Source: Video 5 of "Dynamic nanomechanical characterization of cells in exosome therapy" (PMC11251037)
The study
The authors culture human endometrial stromal cells, injure them with the drug mifepristone (48 h), then add exosomes from human umbilical cord mesenchymal stem cells. They measure the forces the cells exert on a soft gel and examine cell shape, the cytoskeleton, adhesion and proliferation.

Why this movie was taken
To follow the actin cytoskeleton of living cells in the early stage of exosome treatment. Single panel, confocal fluorescence. Red is F-actin (microfilaments); per the methods, the stain for this stage is CellMask Deep Red Actin Tracking Stain, applied for 1 h before the exosomes. Yellow arrows mark cells the authors single out. Recording started 3 h after exosome addition, at 12 frames per hour (one every 5 min); 31 frames, so about 2.5 h. Scale bar 20 µm. No clock is printed. The caption does not restate the mifepristone injury or give the exosome dose for this recording.

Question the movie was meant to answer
Do cell shape and the distribution of F-actin change during this period of exosome treatment, and if so, how?

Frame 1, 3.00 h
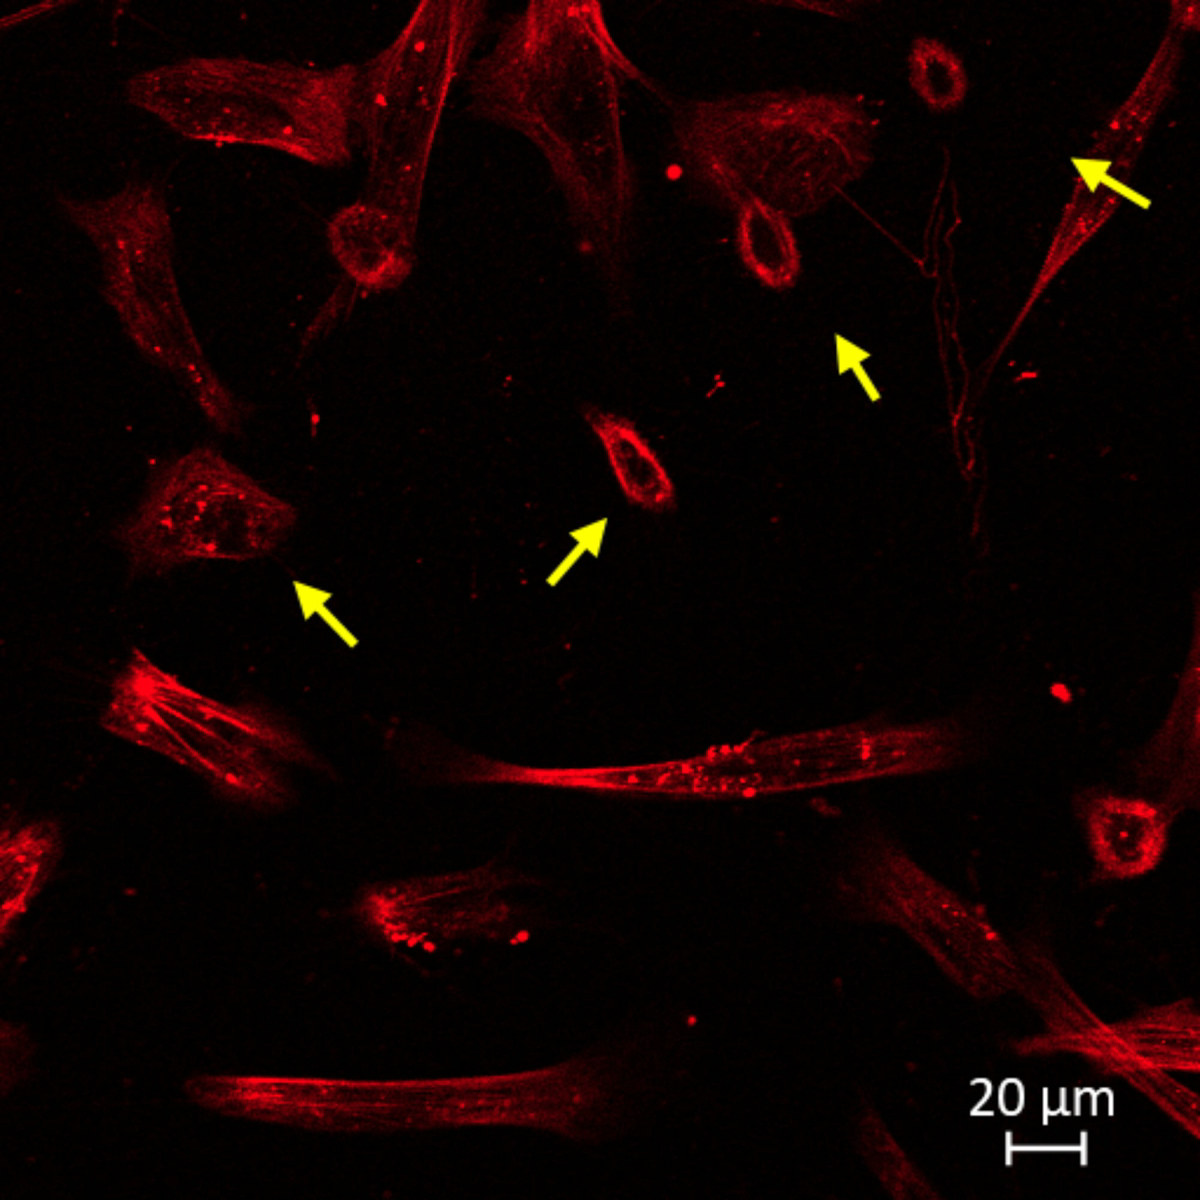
Endometrial stromal cells are fibroblast-like cells that hold their shape through a balance between adhesion to the substrate and tension in their actin. Myosin II pulls on bundled filaments (stress fibres) anchored at focal adhesions, while branched actin pushes the edge outward. Rounded or poorly attached cells keep mainly a cortical actin shell. The study asks whether stem-cell exosomes shift this balance after mifepristone injury, for instance through Rho-family signalling, although neither myosin nor adhesions are labelled here.

Three hours into treatment, the sparse population is already mixed. Several cells are long spindles, one about 150 µm, with F-actin running along their length, which suggests they are attached and under tension. A shorter cell gathers thick bundles into a bright focus at one end, either a strongly loaded adhesion site or a rear being pulled in. Broad polygonal cells carry a fainter meshwork and scattered puncta, perhaps actin patches or dye taken into vesicles. Five compact cells show an F-actin rim around a dark interior: the central arrowed cell, about 30 µm long; one pressed against a spread neighbour in the upper group; one on an upper-group spindle; and two toward the right. That fits weak spreading, strong cortical contraction or both; an optical slice through a tall cell would accentuate the ring. Fine threads near the upper-right spindle may be retraction fibres left by withdrawal. One frame cannot tell whether the compact cells are recovering, newly retracting or still injured.

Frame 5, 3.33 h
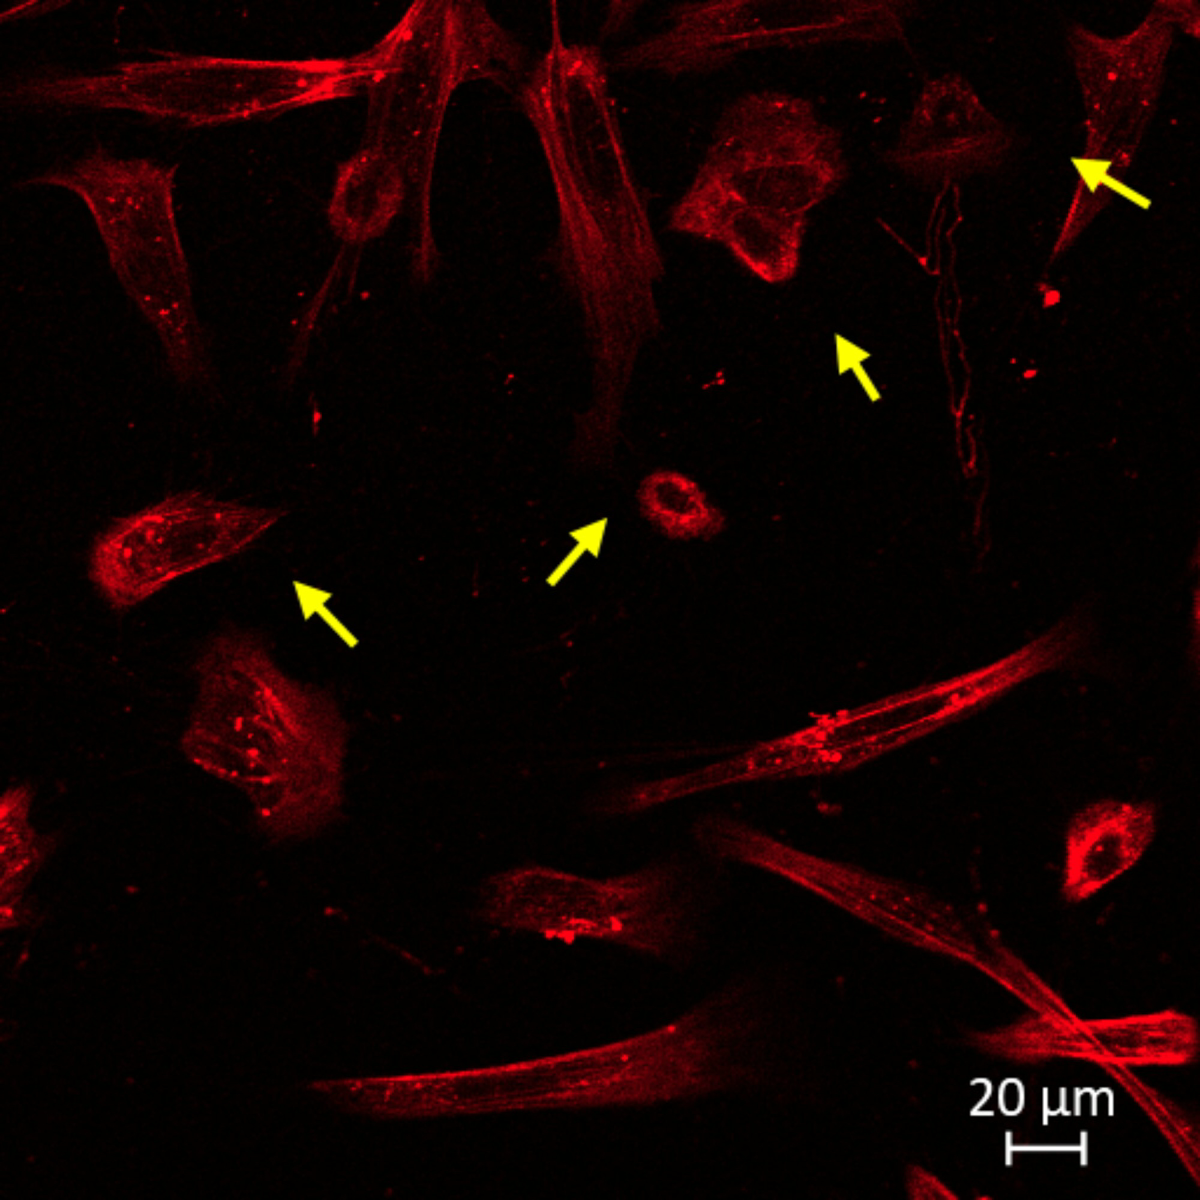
The stromal cells are migrating and reshaping within minutes, probably by pushing one edge forward with branched actin while actomyosin pulls the rear free. The cell with the bright F-actin focus shows this best: the focus breaks up, that end moves about 20 µm, and a dim, fan-shaped sheet widens opposite, so the focus was the contracting rear. The central long spindle abruptly loses about 64 µm of tail between 3.08 and 3.17 h, probably as adhesions gave way, then extends a thin process again. The spindle beside the upper-right arrow shortens its tail and broadens.

Compact cells show that rounding is reversible in both directions. The ringed cell near the right border flattens into a faint, punctate sheet by 3.17 h, then snaps back to a rimmed oval of roughly 30 µm by 3.33 h. The small ringed cell at the upper right begins to flatten at 3.25 h and ends as a fan. The central arrowed one loses its point, shrinks to about 20 µm and stays rounded. The fine threads stay put as cells move, supporting retraction fibres. Without an untreated comparison, none of this can yet be credited to exosomes.

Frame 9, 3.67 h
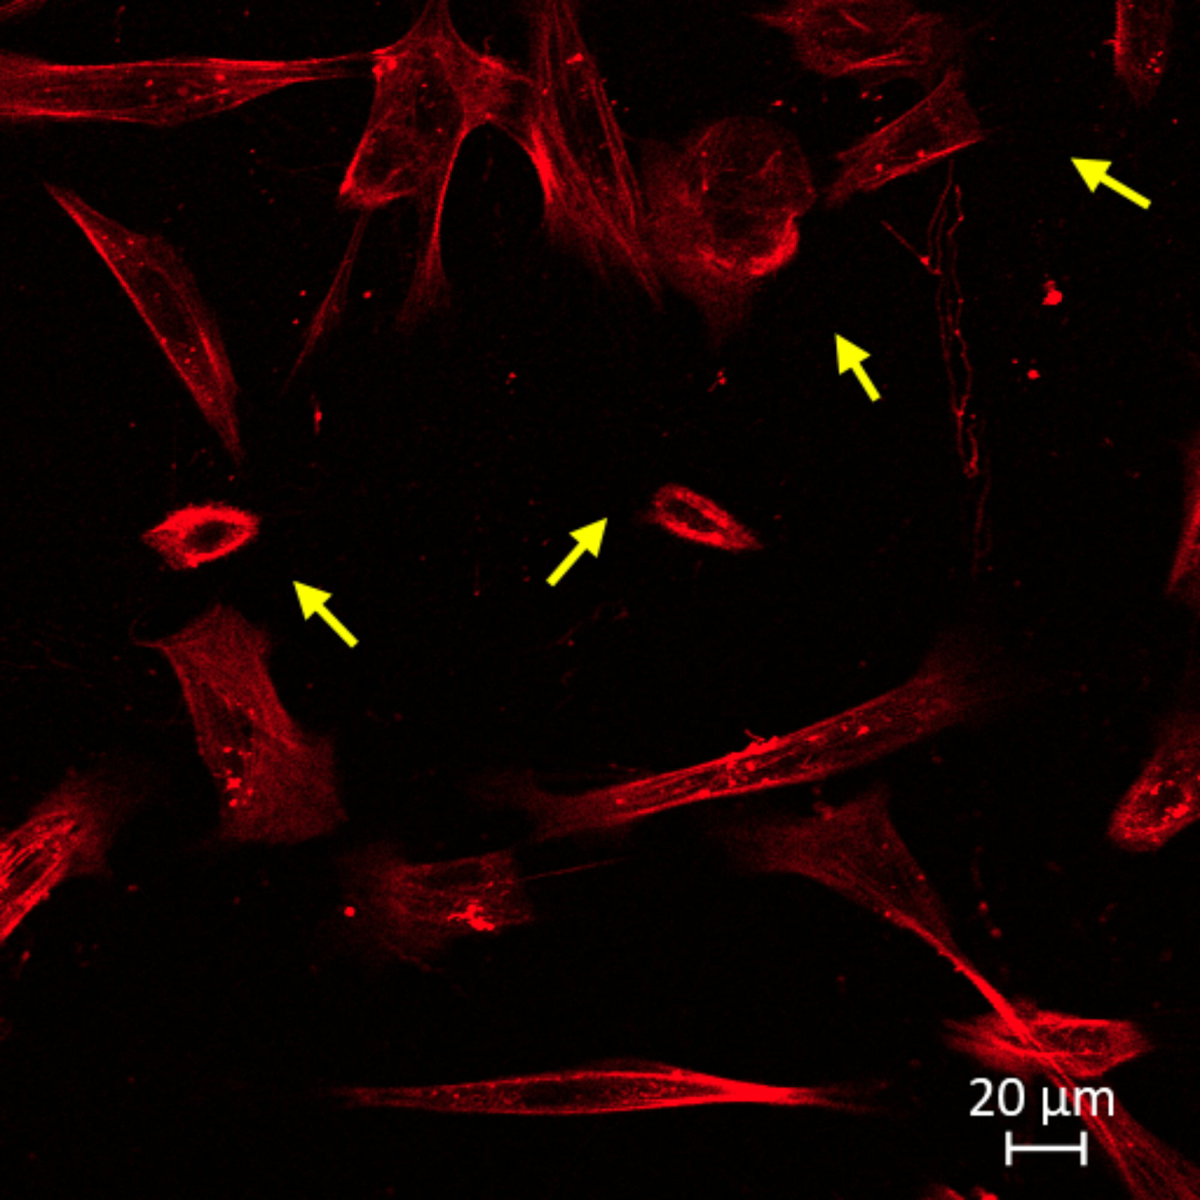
The stromal cells' leading edges are now cycling between collapse and regrowth, with polarity settled only for minutes. The diagonal spindle shows it clearly: one end withdraws into a bright F-actin focus by 3.42 h, then spreads into a dim two-lobed sheet by 3.67 h, while the stalk behind condenses into a bright cord. Probably the adhesions slipped, actomyosin gathered the filaments, and branched actin then rebuilt a thin front. The long central spindle similarly loses about 50 µm at one end by 3.50 h and regrows it. A short punctate cell reverses outright: its former front shrinks, and it advances the other way, trailing a thin fibre.

The arrowed cells do not share a direction. The left one rounds up, shrinking from about 50 to 30 µm and to less than half its area as F-actin concentrates in a rim. The upper-right one does the reverse, its earlier fan becoming a bundled spindle of about 45 µm. The central cell elongates again but keeps its rim. The arrowed ring in the upper group stays pressed against its spread neighbour while a faint sheet emerges below them; which cell owns the sheet is unclear. An unarrowed ring in that group opens into an angular, bundled edge. This looks like ongoing remodelling, not uniform recovery.

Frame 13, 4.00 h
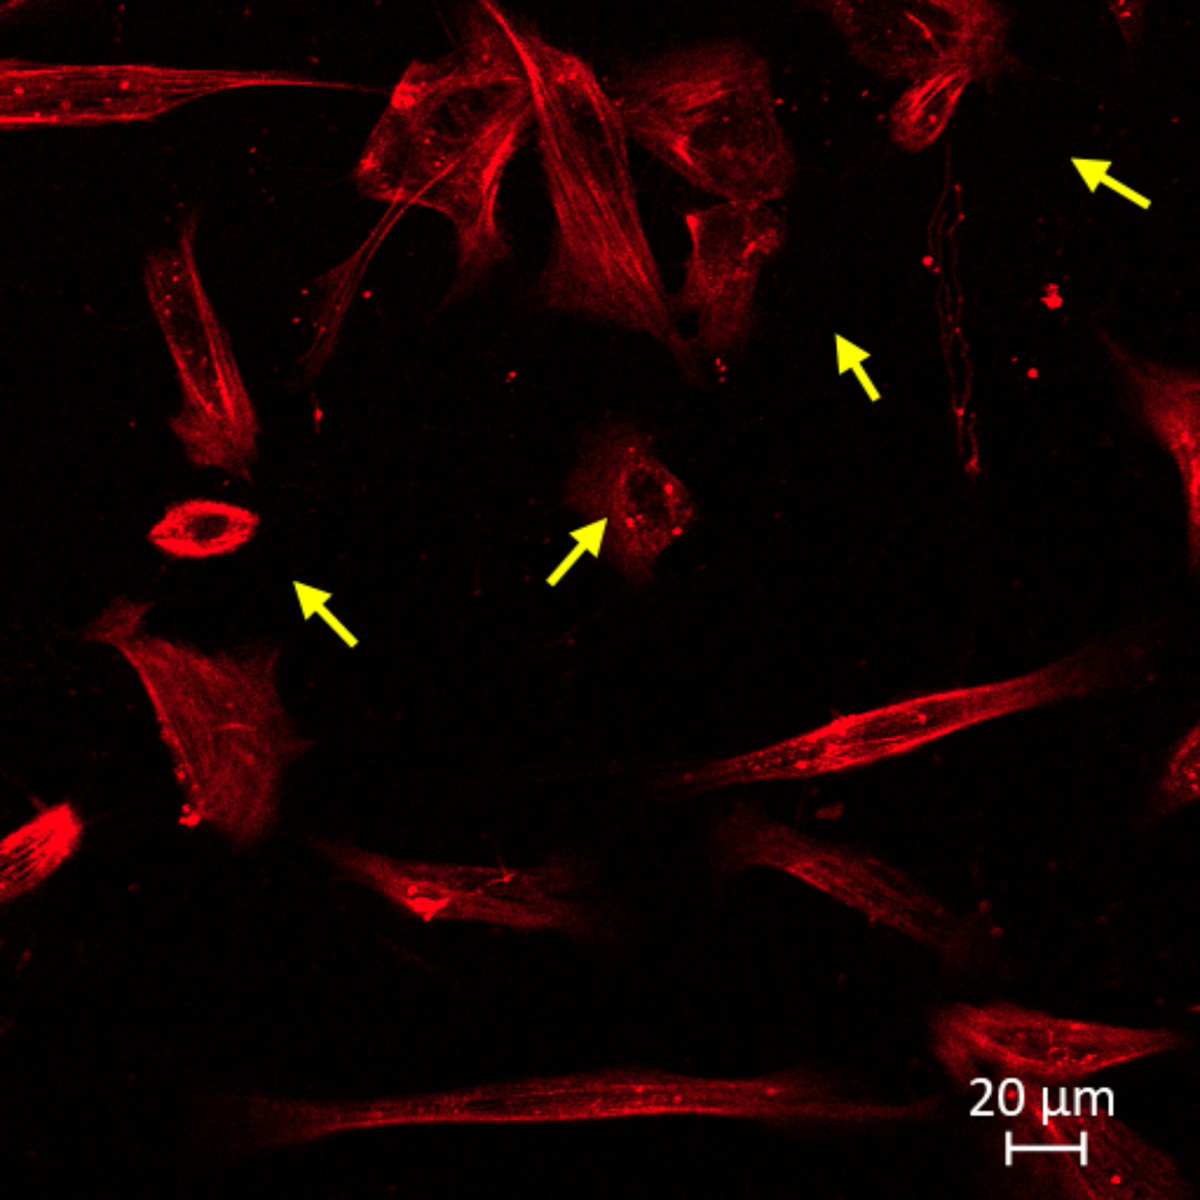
Adhesion and contraction are now falling out of step in individual stromal cells, so some spread while others recoil. The central arrowed cell gives the clearest spreading: it keeps its F-actin rim until 3.75 h, then pushes out a faint sheet and more than doubles its area, to about 700 µm², as the rim gives way to puncta. Probably cortical tension eased while branched actin built new adherent edge. The left arrowed cell stays a compact, rimmed lens, and the upper-right arrowed cell shrinks from about 45 to 30 µm, so recovery is still not uniform.

The long central spindle stretches until 3.83 h, then loses roughly 64 µm of tail by 3.92 h and its body brightens, consistent with adhesions failing under stored tension. The diagonal cell's front collapses, its cord parts, and both ends respread; the cord may have belonged to a neighbour rather than being its stalk, as I described it. In the upper group, the arrowed cell and its spread neighbour resolve into two bodies, probably overlapping cells separating.

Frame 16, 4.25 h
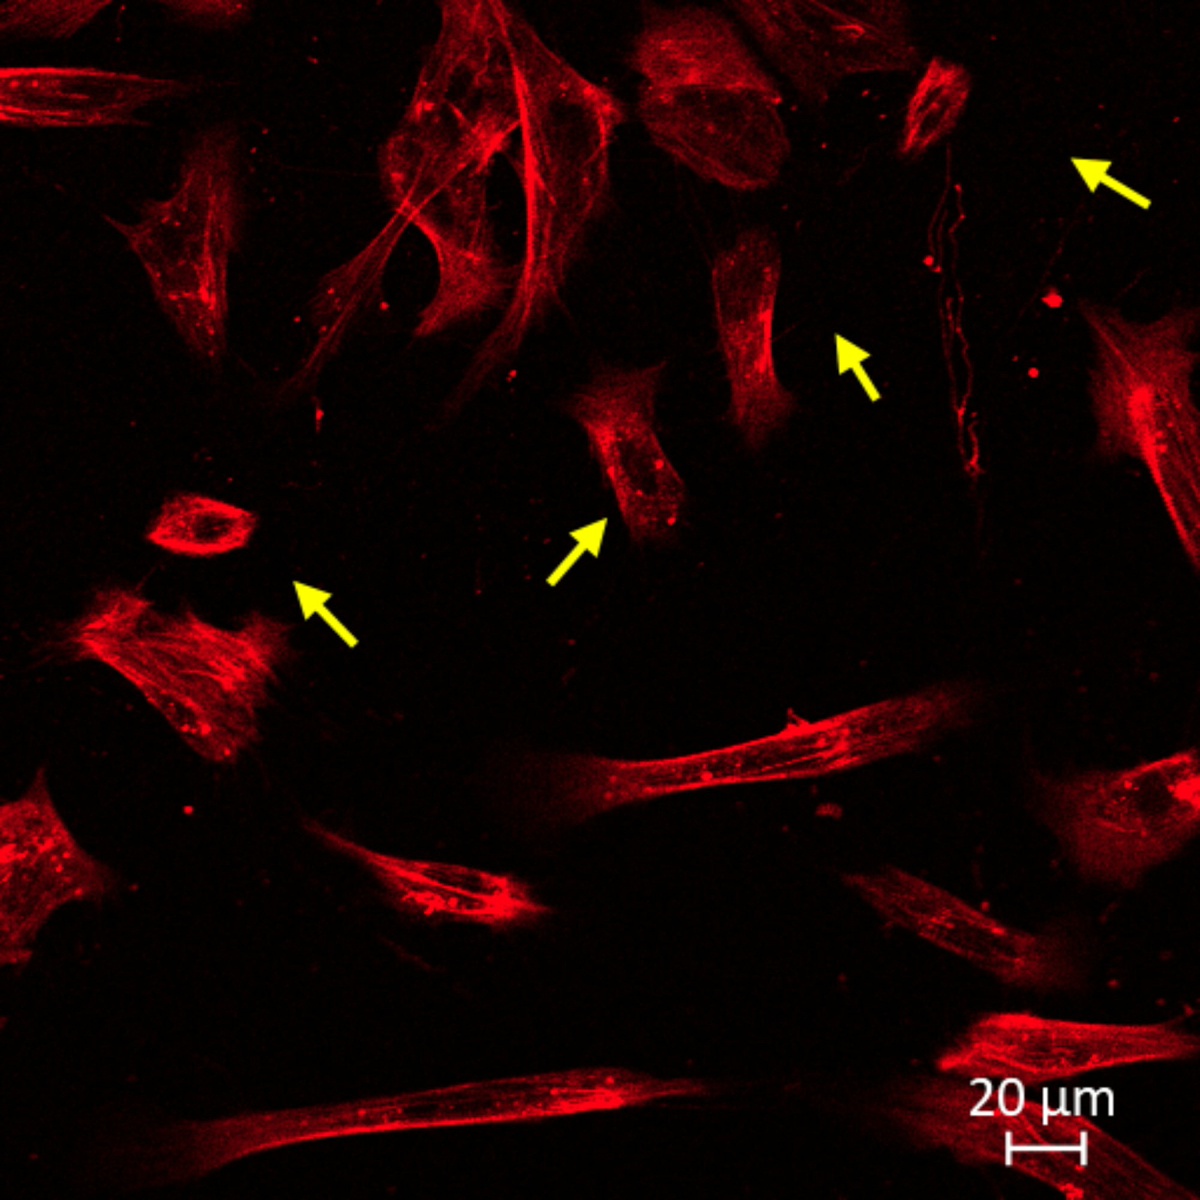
Several stromal cells are now coupling rear release to frontward spreading, the step that turns stretching into migration. In the central spindle one end holds until 4.08 h, then recoils about 45-50 µm by 4.17 h while the opposite end fans out. The lower spindle gives way in two steps, slipping about 20 µm by 4.08 h and recoiling another 40 µm by 4.17 h as its other end advances. Its recoiling end brightens sharply and regrows a thin process by 4.25 h, probably because collapse concentrates existing F-actin as well as any new assembly.

The arrowed cells diverge further. The central one moves its sheet to one end and lengthens to about 45 µm, so its spreading has become polarized. The cell beside the upper group pulls free of its neighbour and stretches to about 55 µm, with a bright F-actin band along one side. The left cell remains a rimmed lens, and the upper-right cell stays compact as its larger neighbour draws away.

In the upper group, a fan-shaped cell loses one corner by 4.17 h, then narrows around a thick actin bundle, suggesting that tension redistributes onto the remaining anchors.

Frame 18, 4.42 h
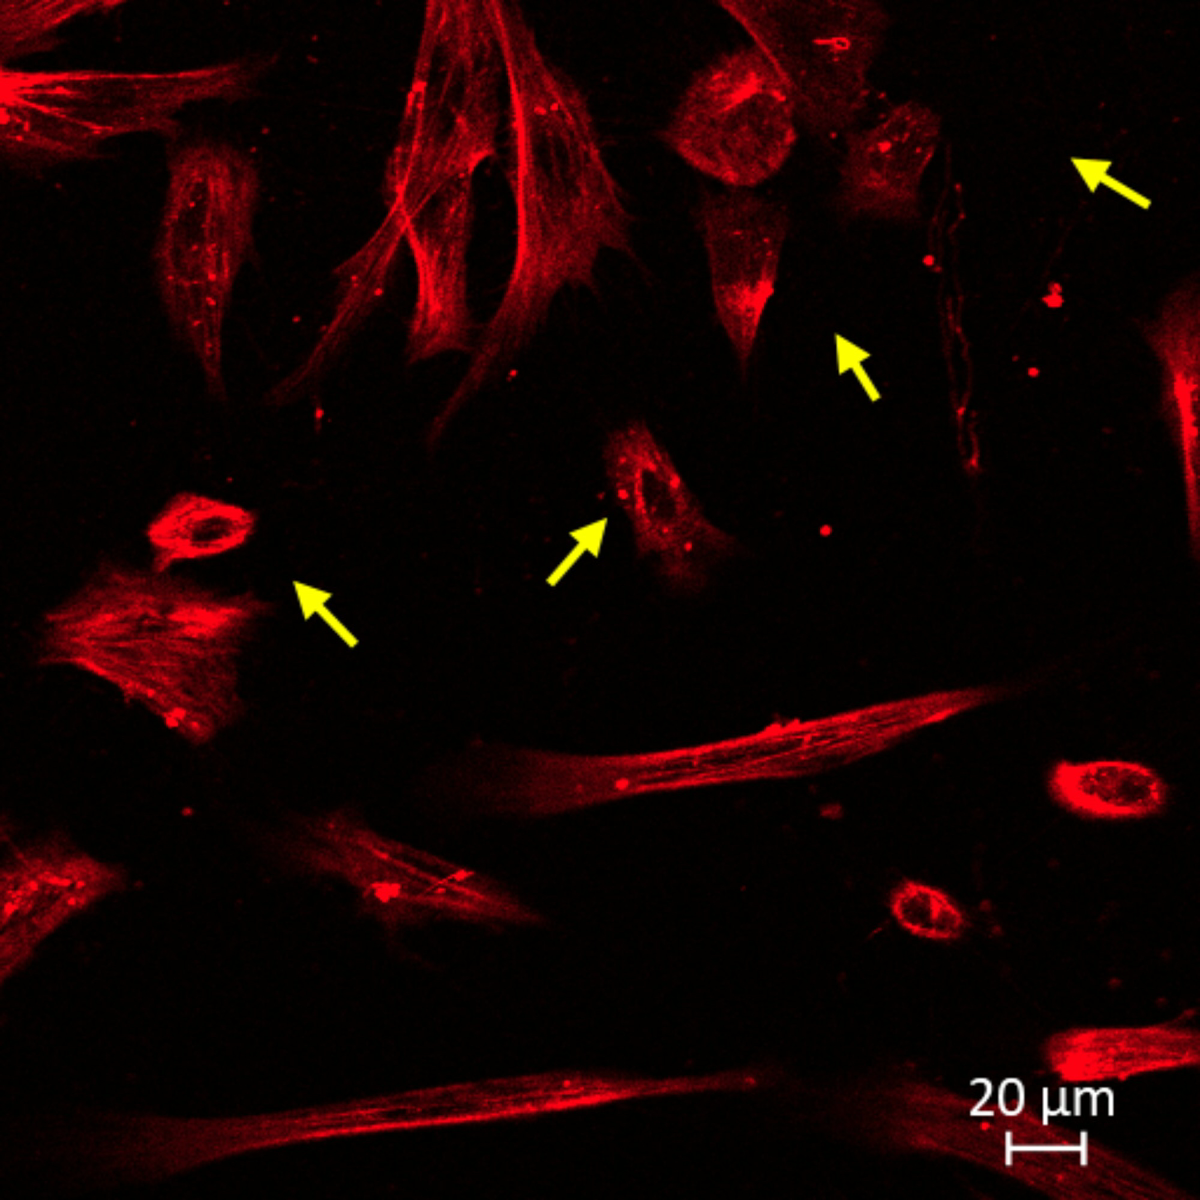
Spreading and collapse are now trading places between stromal cells, strengthening the view that the compact, rimmed form is a state cells can enter and leave within minutes. Two spread cells at the right enter it together. The fan-shaped one draws in its sheet by 4.33 h and becomes a 30 µm oval, while the former diagonal cell shrinks from about 60 to 20 µm, mostly in the last five minutes, leaving faint threads where its ends had been. Probably adhesions failed under actomyosin tension, piling F-actin into the cortex; greater cell height would also brighten that rim.

The upper-right arrowed cell does the opposite, pushing out a faint sheet as its rim dissolves. The central arrowed cell loses its upper sheet, then spreads from its lower end, reversing polarity. The arrowed cell beside the upper group gathers F-actin into a retracting lower end, then widens opposite. The left one stays rimmed. Retraction therefore need not mean persistent injury, nor spreading lasting recovery.

